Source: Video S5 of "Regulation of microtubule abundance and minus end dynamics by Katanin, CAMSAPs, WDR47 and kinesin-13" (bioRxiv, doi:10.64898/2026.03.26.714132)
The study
The authors mix purified proteins with dynamic microtubules on glass, without cells, and film by TIRF microscopy how the microtubule-severing enzyme katanin, the minus-end-binding CAMSAPs, the CAMSAP partner WDR47 and a kinesin-13 act together.

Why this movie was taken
It tests katanin in the presence of both CAMSAP3 and WDR47. Microtubules grow from stabilised seeds fixed to the glass, in 15 µM pig brain tubulin with 40 nM CAMSAP3 and 150 nM WDR47. Katanin is flowed in 5 min after the movie starts; a printed label reads "Flow-in with katanin". Three panels, left to right: 40 nM katanin p60/p80C (p80 lacking its WD40 domain), 200 nM p60/p80C, and 250 nM full-length p60/p80. Printed colours: tubulin and CAMSAP3 yellow, WDR47 magenta, katanin cyan; overlapping signals can look white. Images were taken every 3 s; the printed clock runs from 00:00 to 20:00 min. Scale bar 5 µm.

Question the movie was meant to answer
What happens to the microtubules and to the labelled proteins on them, before and after katanin flow-in, and does it differ between the three panels?

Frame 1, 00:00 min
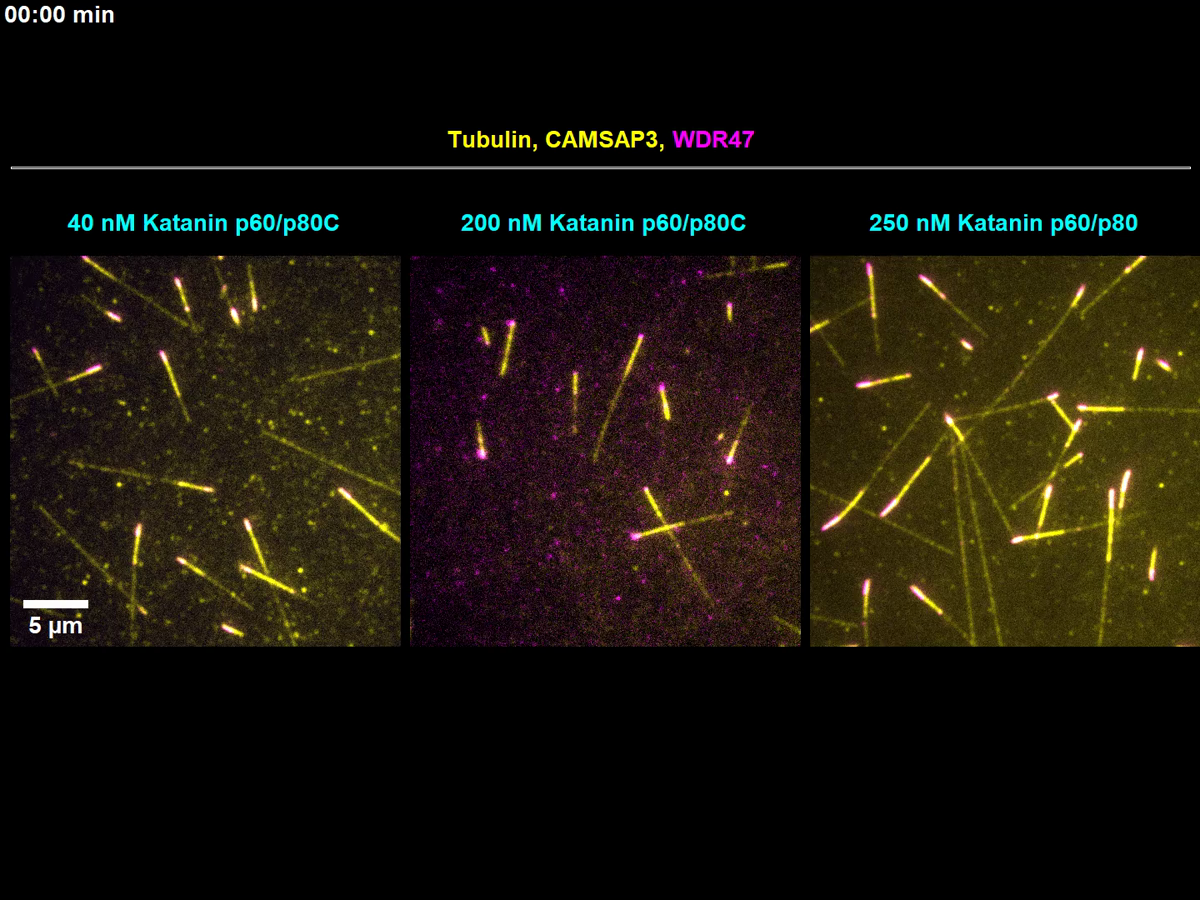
Each panel holds stabilised seeds from which soluble tubulin adds at both ends, quickly at the plus end, which switches between growth and shrinkage, and slowly at the minus end. In earlier work, CAMSAP3 recognised growing minus ends and remained on the lattice they laid down, slowing growth there and protecting that stretch from depolymerisation; WDR47 is its binding partner. Katanin's p60 subunit is an AAA ATPase that uses ATP to pull tubulin out of the lattice, and p80 helps it bind microtubules and CAMSAPs. The experiment asks whether a minus end carrying both CAMSAP3 and WDR47 recruits katanin, resists it or is cut, and whether dose or p80's WD40 domain matters.

Katanin is still absent, and the system is already polar. WDR47 sits at one end of most seeds, as a spot or short stretch, while long, fainter dynamic lattice extends mostly from the other end. The WDR47-bearing ends are therefore almost certainly minus ends, held by CAMSAP3, and the faint extensions plus-end growth. Because CAMSAP3 shares tubulin's channel, WDR47 is the clearer guide to the complex. Some seeds lack a long extension, perhaps after a recent catastrophe. Starting microtubule density and WDR47 background differ between panels, so each is best compared with its own pre-katanin state.

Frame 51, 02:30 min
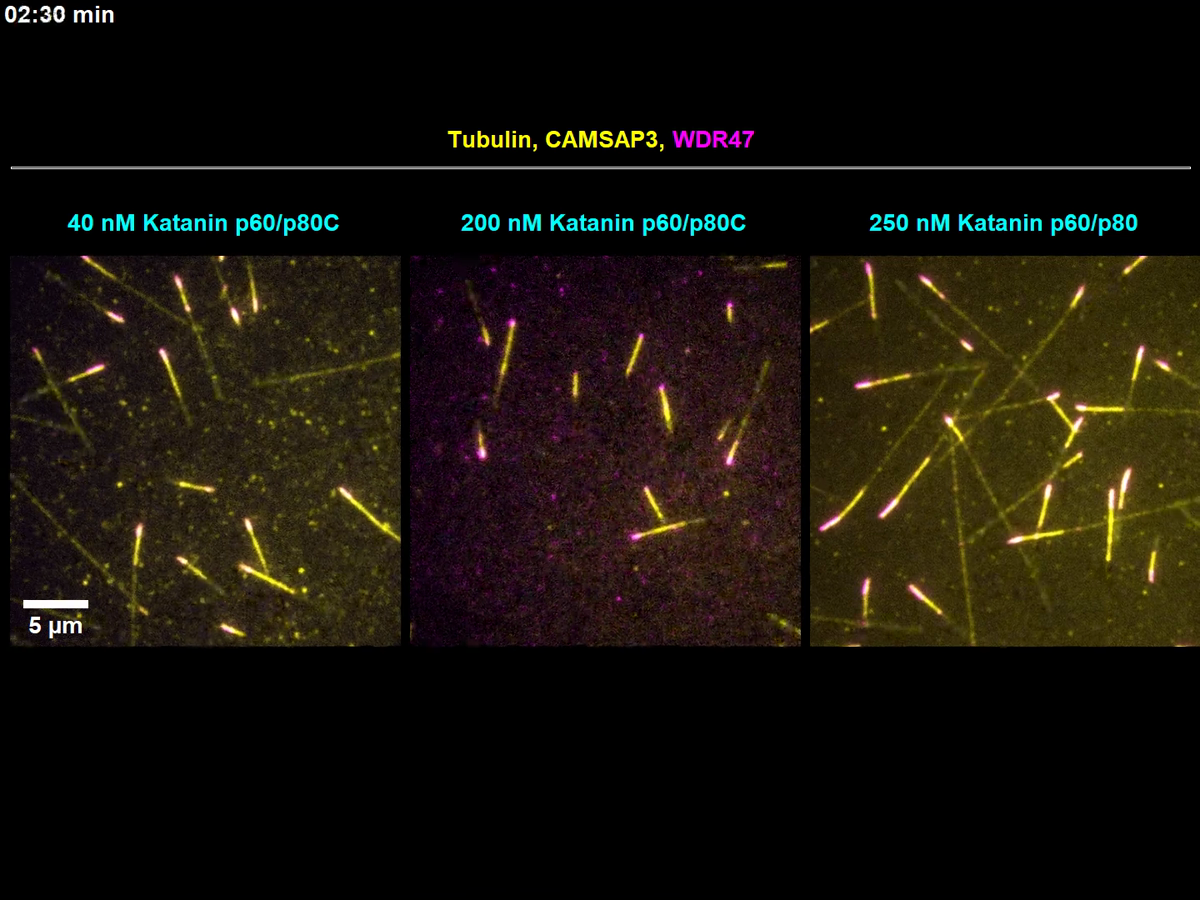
Plus ends are going through ordinary dynamic instability while katanin is still absent. In the middle panel, the seed crossing another loses its roughly 7 µm extension within the first 24 s, and two more long extensions disappear by 00:51. Each collapses back to its seed, which stays, as expected when a plus end loses its GTP-tubulin cap and the GDP lattice peels away until it meets stabilised tubulin. Regrowth is much slower: one of these seeds has only a short new extension by 02:30, while a neighbour adds a few micrometres over about two minutes. Extensions also come and go in the side panels, which supports the earlier guess that bare seeds had recently undergone catastrophe.

WDR47 stays at the same, opposite ends throughout, with little visible lengthening, so the minus-end complex is probably stable and its ends slow-growing. After flow-in, loss of a plus-end extension alone will therefore not show severing; breaks within the lattice, or loss of seeds or WDR47-bearing ends, would be stronger evidence.

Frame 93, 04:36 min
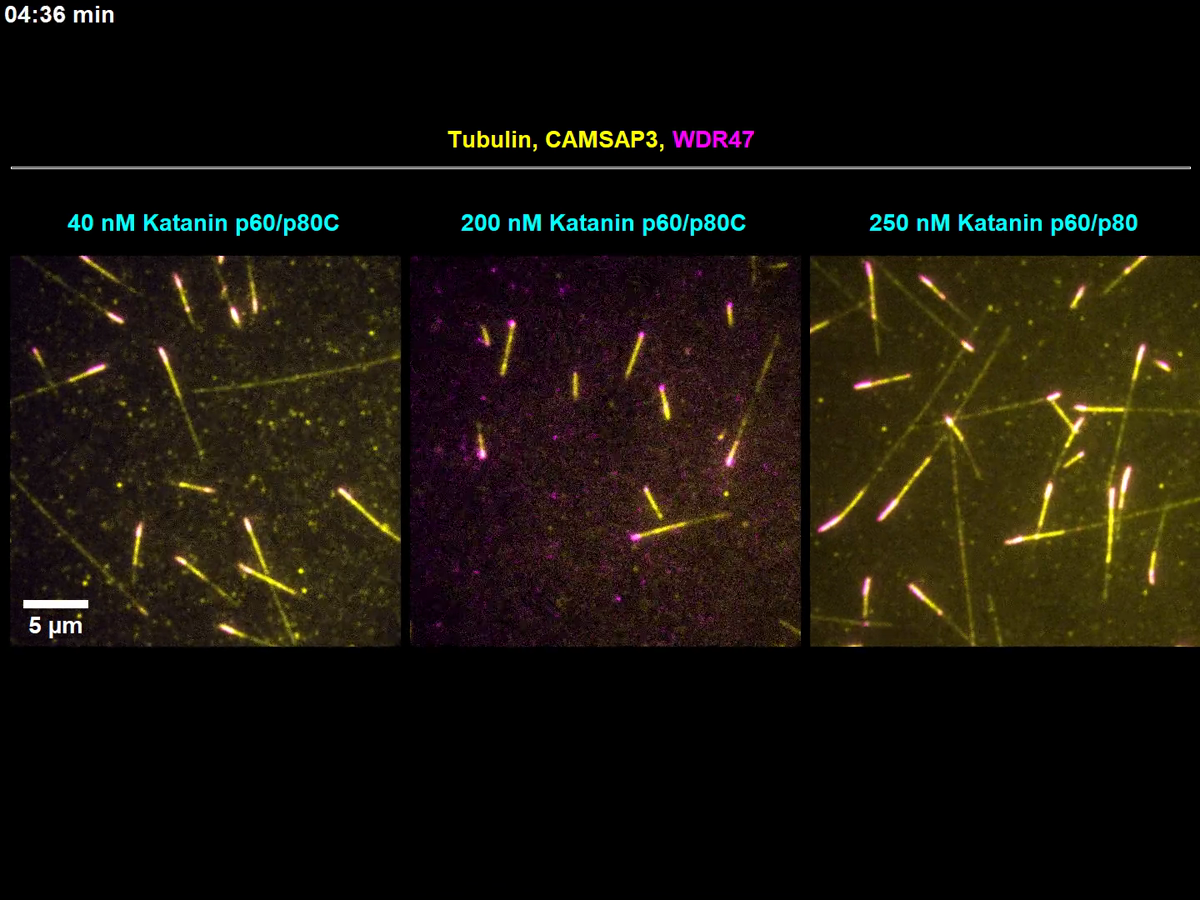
Plus ends keep cycling between slow growth and abrupt collapse, so this last stretch before flow-in sets the katanin-free baseline. In the middle panel, the seed crossing another and a WDR47-capped neighbour each lengthen by about 2 µm over the two minutes, roughly 1 µm/min. Two other seeds there keep long extensions until 03:33 and are bare by 03:54, fitting loss of the GTP cap. A small filament nearby shrinks to a spot in the same window, probably leaving only a very short seed. With no katanin present, the near-coincidence is most likely chance. Extensions also vanish and appear in both side panels.

WDR47 stays at the same minus ends, including those whose plus-end extension has just collapsed, so the minus-end complex does not depend on the state of the other end. The middle panel enters flow-in with few long extensions, leaving little dynamic lattice there in which to detect cutting.

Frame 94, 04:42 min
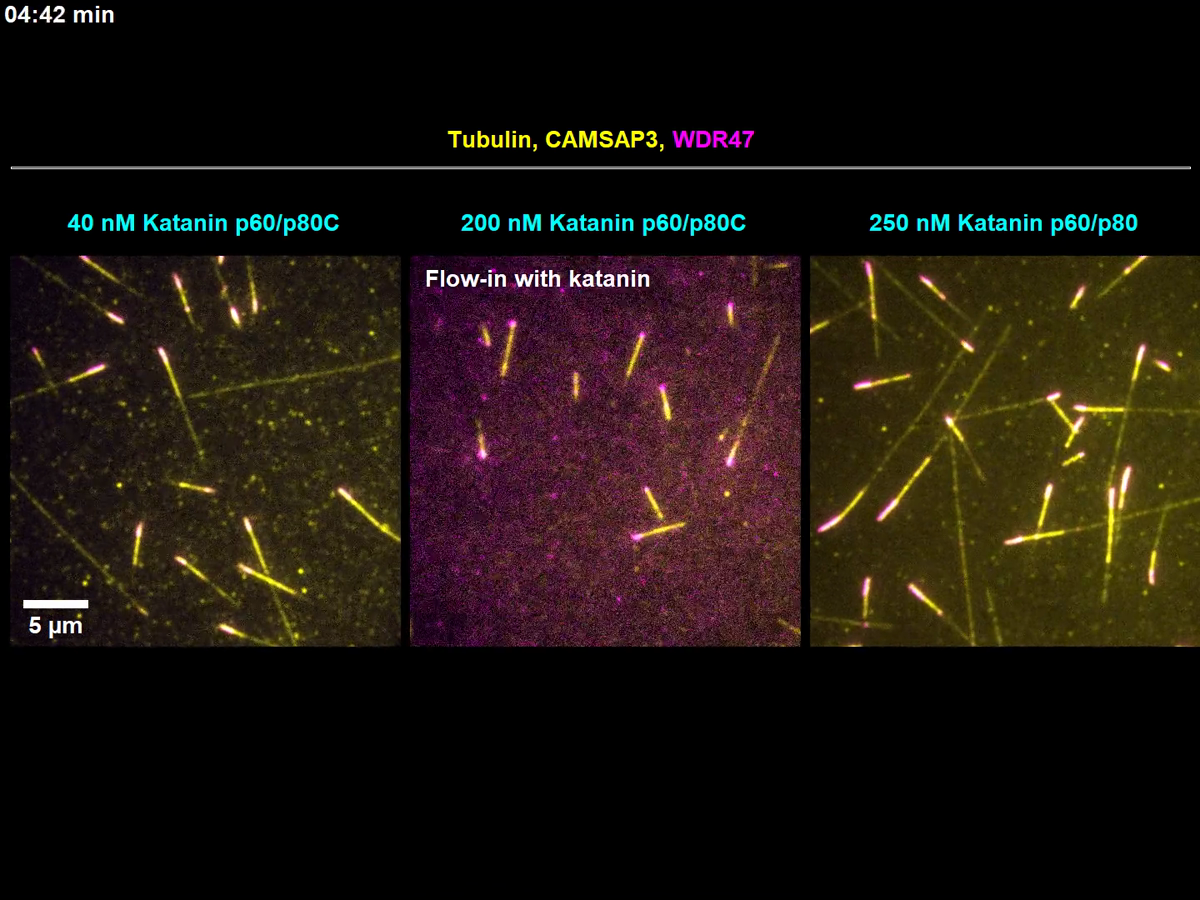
Katanin is being added to the middle panel, judging by its flow-in label; the side panels carry no label yet and look unchanged, so they still report the katanin-free state. The diffuse WDR47-channel signal rises across the whole middle field, not selectively on microtubules. That probably reflects solution exchange, perhaps with a small change in focus, and is not evidence of new binding. No distinct katanin signal is visible on any lattice.

The microtubule lying against another seed loses its roughly 3.5 µm plus-end extension within 6 s and is left as a bare seed still carrying WDR47 at its minus end. Because ordinary catastrophe produced similar losses before flow-in, and no internal break is visible, this is not yet evidence of severing; disturbance by the flow or a brief drop in free tubulin could also have triggered it. A neighbour keeps its long extension, and the WDR47-capped minus ends persist, so the minus-end complex survives the exchange so far.

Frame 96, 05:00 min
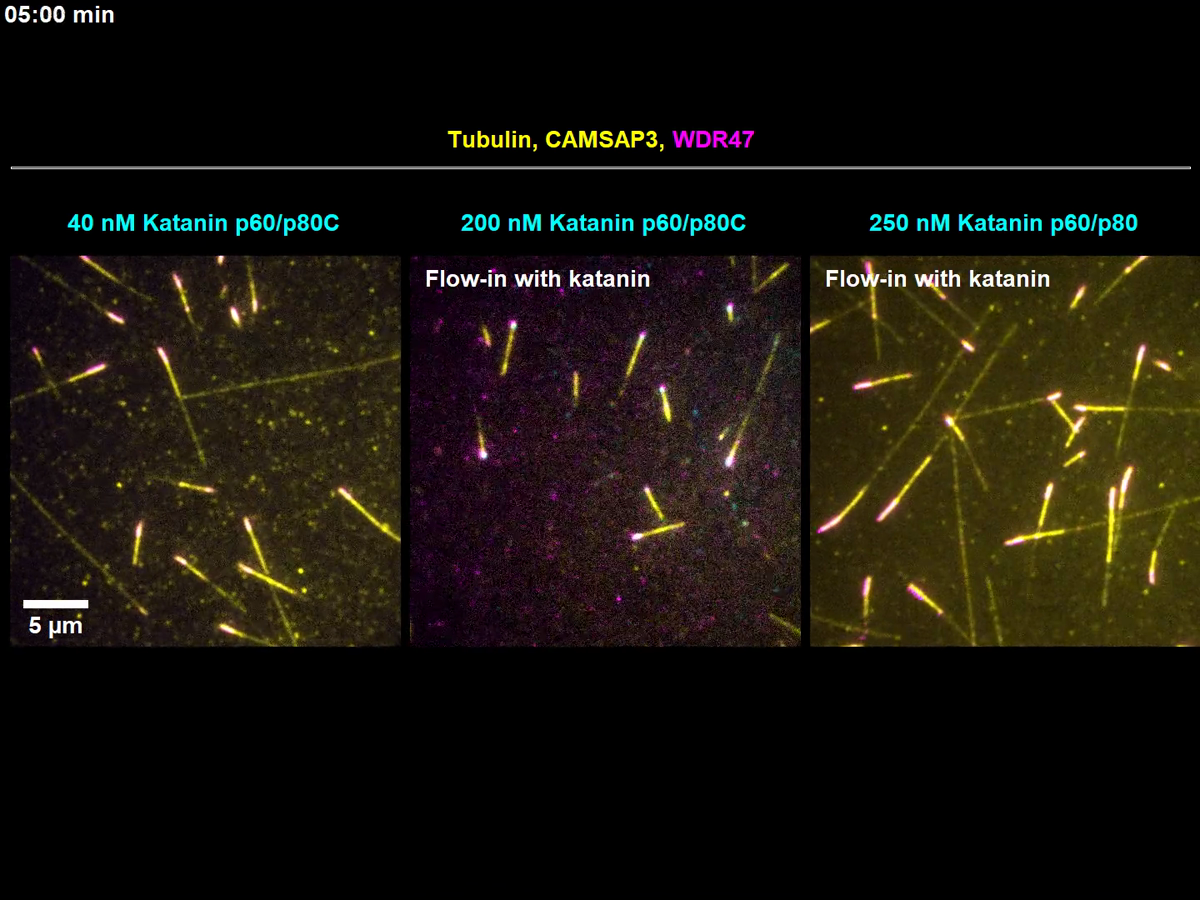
Katanin p60/p80C is arriving at the WDR47-bearing minus ends in the middle panel. Between 04:45 and 05:00, several of these caps shift from mostly WDR47 signal to near white, as expected when katanin signal is added to tubulin/CAMSAP3 and WDR47, whose own signals barely change. The seed shafts show little or no katanin, so the minus-end complex is probably concentrating the enzyme, rather than katanin coating the lattice at random. Whether CAMSAP3 or WDR47 is the direct docking partner cannot be told here.

Binding has not yet produced visible cutting. WDR47 stays at the caps, the seeds stay whole, and the long plus-end extension survives. Another seed, bare at 04:36, now carries a faint extension of nearly 2 µm. That is several times the earlier growth of about 1 µm/min, so it could be growth boosted by the fresh tubulin or a piece carried there by flow. The diffuse WDR47 haze has subsided, supporting its reading as a transient of flow-in.

The full-length katanin panel has just been labelled for flow-in but shows no clear katanin at its minus ends or loss of lattice; the 40 nM panel is still unlabelled and essentially unchanged.

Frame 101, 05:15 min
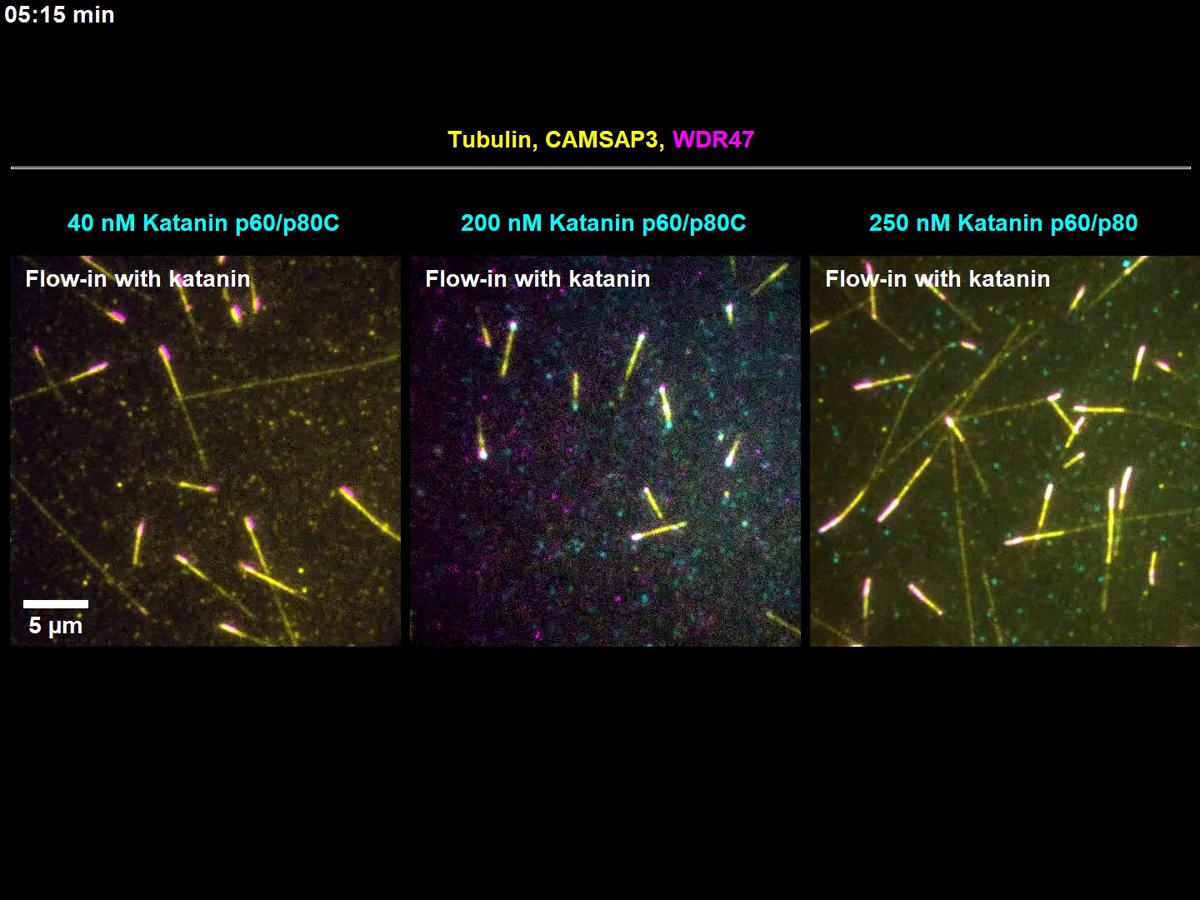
Katanin p60/p80C is now spreading beyond the minus-end caps in the middle panel, with katanin signal along the shaft of one WDR47-capped seed and at one end of a neighbour. It also reaches the long plus-end extension that had survived flow-in, which then disassembles from its tip back to the seed between 05:06 and 05:15. Shrinkage averages about 0.8 µm/s, against 0.4–0.5 µm/s in collapses before katanin. The smooth retreat from the tip, with no internal gap, fits catastrophe better than a cut near the base; katanin along the lattice may have weakened it and sped the peeling, though flow could also contribute. The seed and its WDR47 cap persist.

In the full-length panel, flow bends the flexible dynamic extensions. By 05:15, katanin's share of the minus-end signal has risen only slightly, suggesting weak recruitment there too. Several extensions have vanished while others persist, so severing is not established.

The 40 nM panel is only now receiving katanin and its microtubules are intact. WDR47's common sideways offset there is probably channel misalignment during flow, not relocation.

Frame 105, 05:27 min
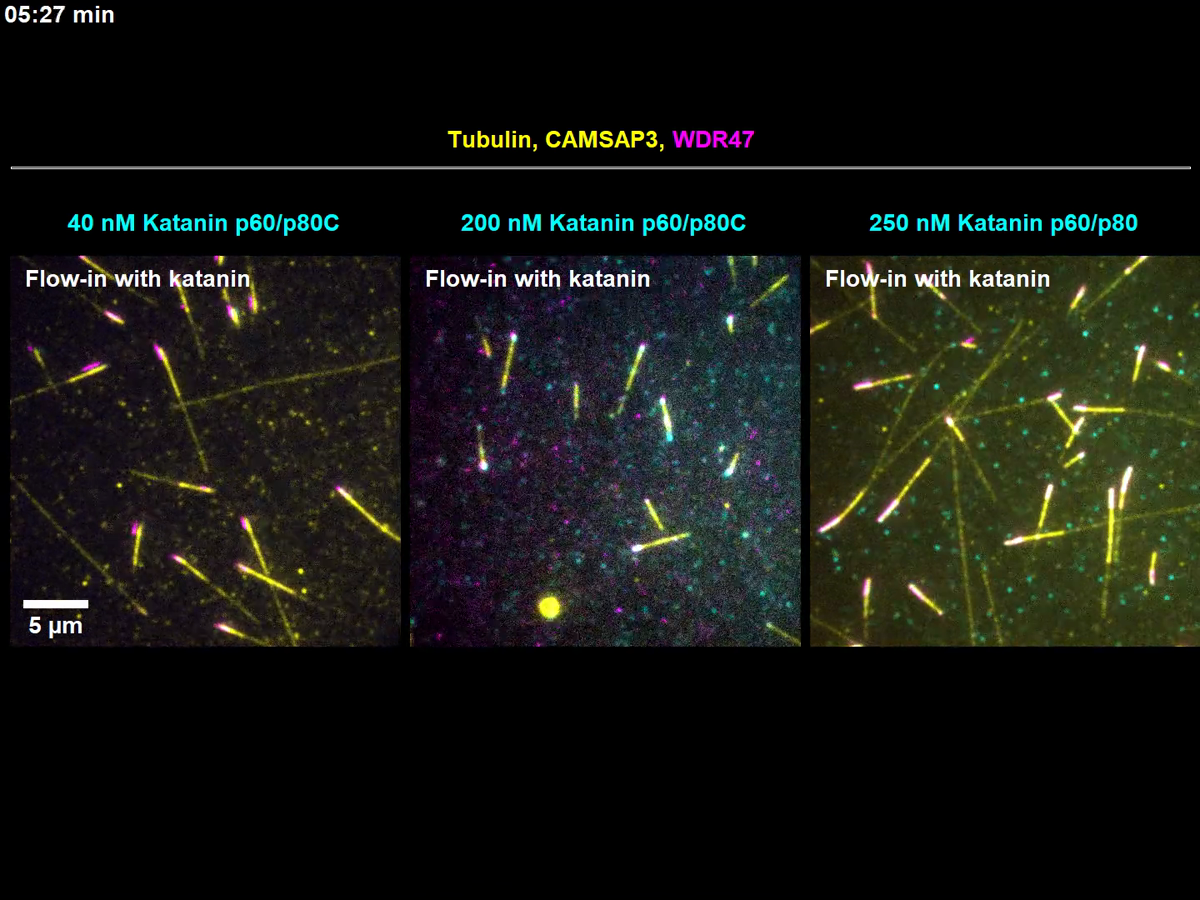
Katanin has reached all three chambers, and at 200 nM p60/p80C the first minus-end complex is beginning to go. The right-hand seed, whose plus-end extension has just collapsed, gathers katanin around its cap and then loses about a third of its WDR47 signal between 05:24 and 05:27. Katanin is probably extracting or cutting the CAMSAP3/WDR47-bearing lattice there. The other caps keep their WDR47, with katanin on them, along one shaft and at the opposite, presumed plus, end of a few seeds. Occupancy thus precedes loss by about 25 s at the quickest site.

At 250 nM full-length katanin, caps stay whole and most remaining long extensions survive, so recruitment there does not mean immediate severing.

At 40 nM, long dynamic extensions persist and katanin is not clearly detectable on them. A faint extension of several micrometres comes into view at the plus end of one WDR47-capped seed within seconds, far faster than the roughly 1 µm/min growth seen earlier. It has probably swung back toward the glass, into the TIRF field. Some apparent losses during flow could likewise be displacement rather than disassembly.

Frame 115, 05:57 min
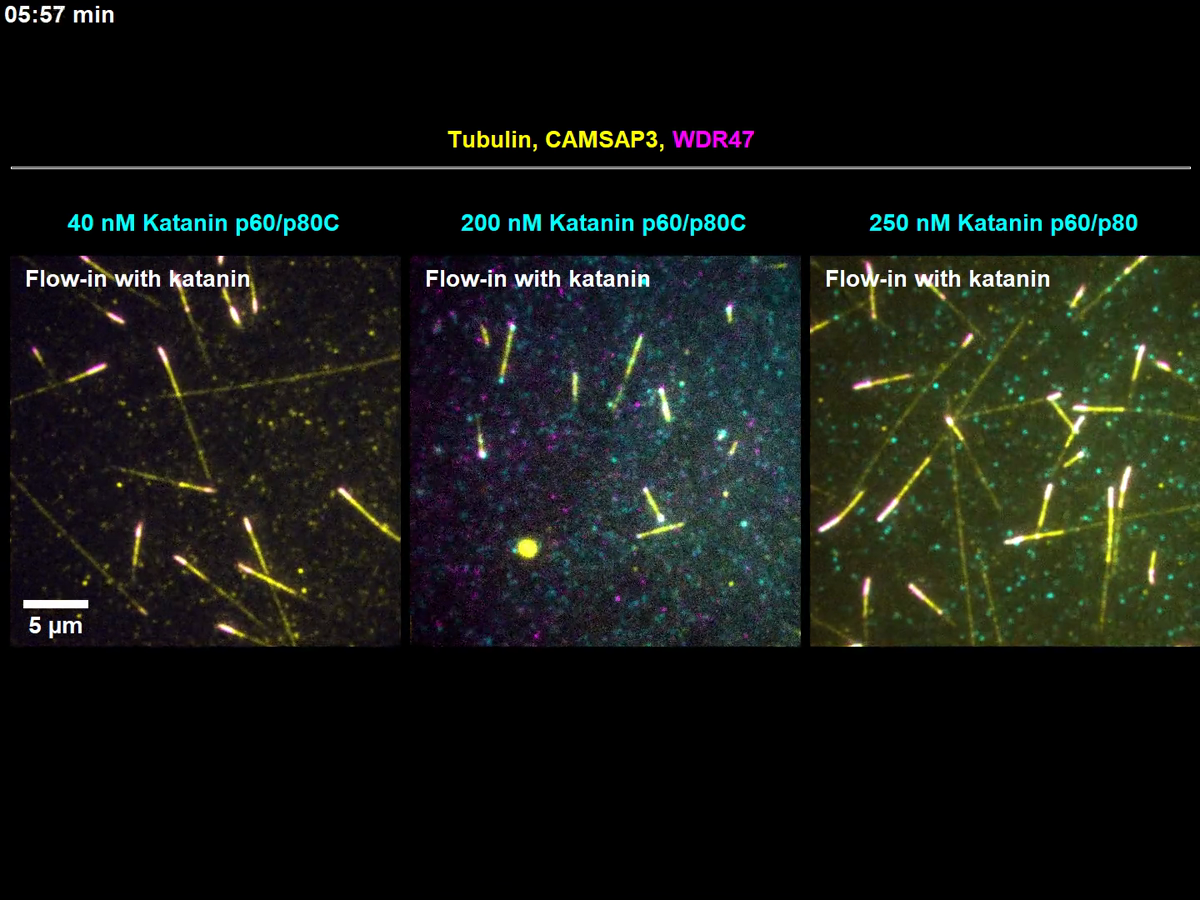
At 200 nM p60/p80C, minus-end complexes are being removed one after another. The right-hand seed loses most of its WDR47 by 05:45, and its bright body is eroded from the minus-end side to a short remnant by 05:57. Seeds are stabilised, so catastrophe alone should not do this. The seed in the upper middle loses its cap gradually, between 05:30 and 05:39. The nearly horizontal seed beside another keeps its cap until 05:39, shows only a small katanin-rich remnant at 05:42 and none at 05:45, while its body remains. In that same 3 s a bright spot appears at the facing end of the neighbouring seed and stays, so the neighbour may have caught the released piece, though separate recruitment would look the same. Katanin has probably cut or extracted the CAMSAP3/WDR47-bearing lattice in each case. Three other caps persist, so attack is not synchronous.

At 40 nM, WDR47 realigns with the minus ends and long extensions survive. Many survive in the full-length panel too, one swinging back straight as flow eases. Tubulin/CAMSAP3 plus WDR47 overlap alone can look white, as caps at 40 nM show, but in the full-length panel katanin's share at the caps is slowly rising, so weak recruitment is likely there.

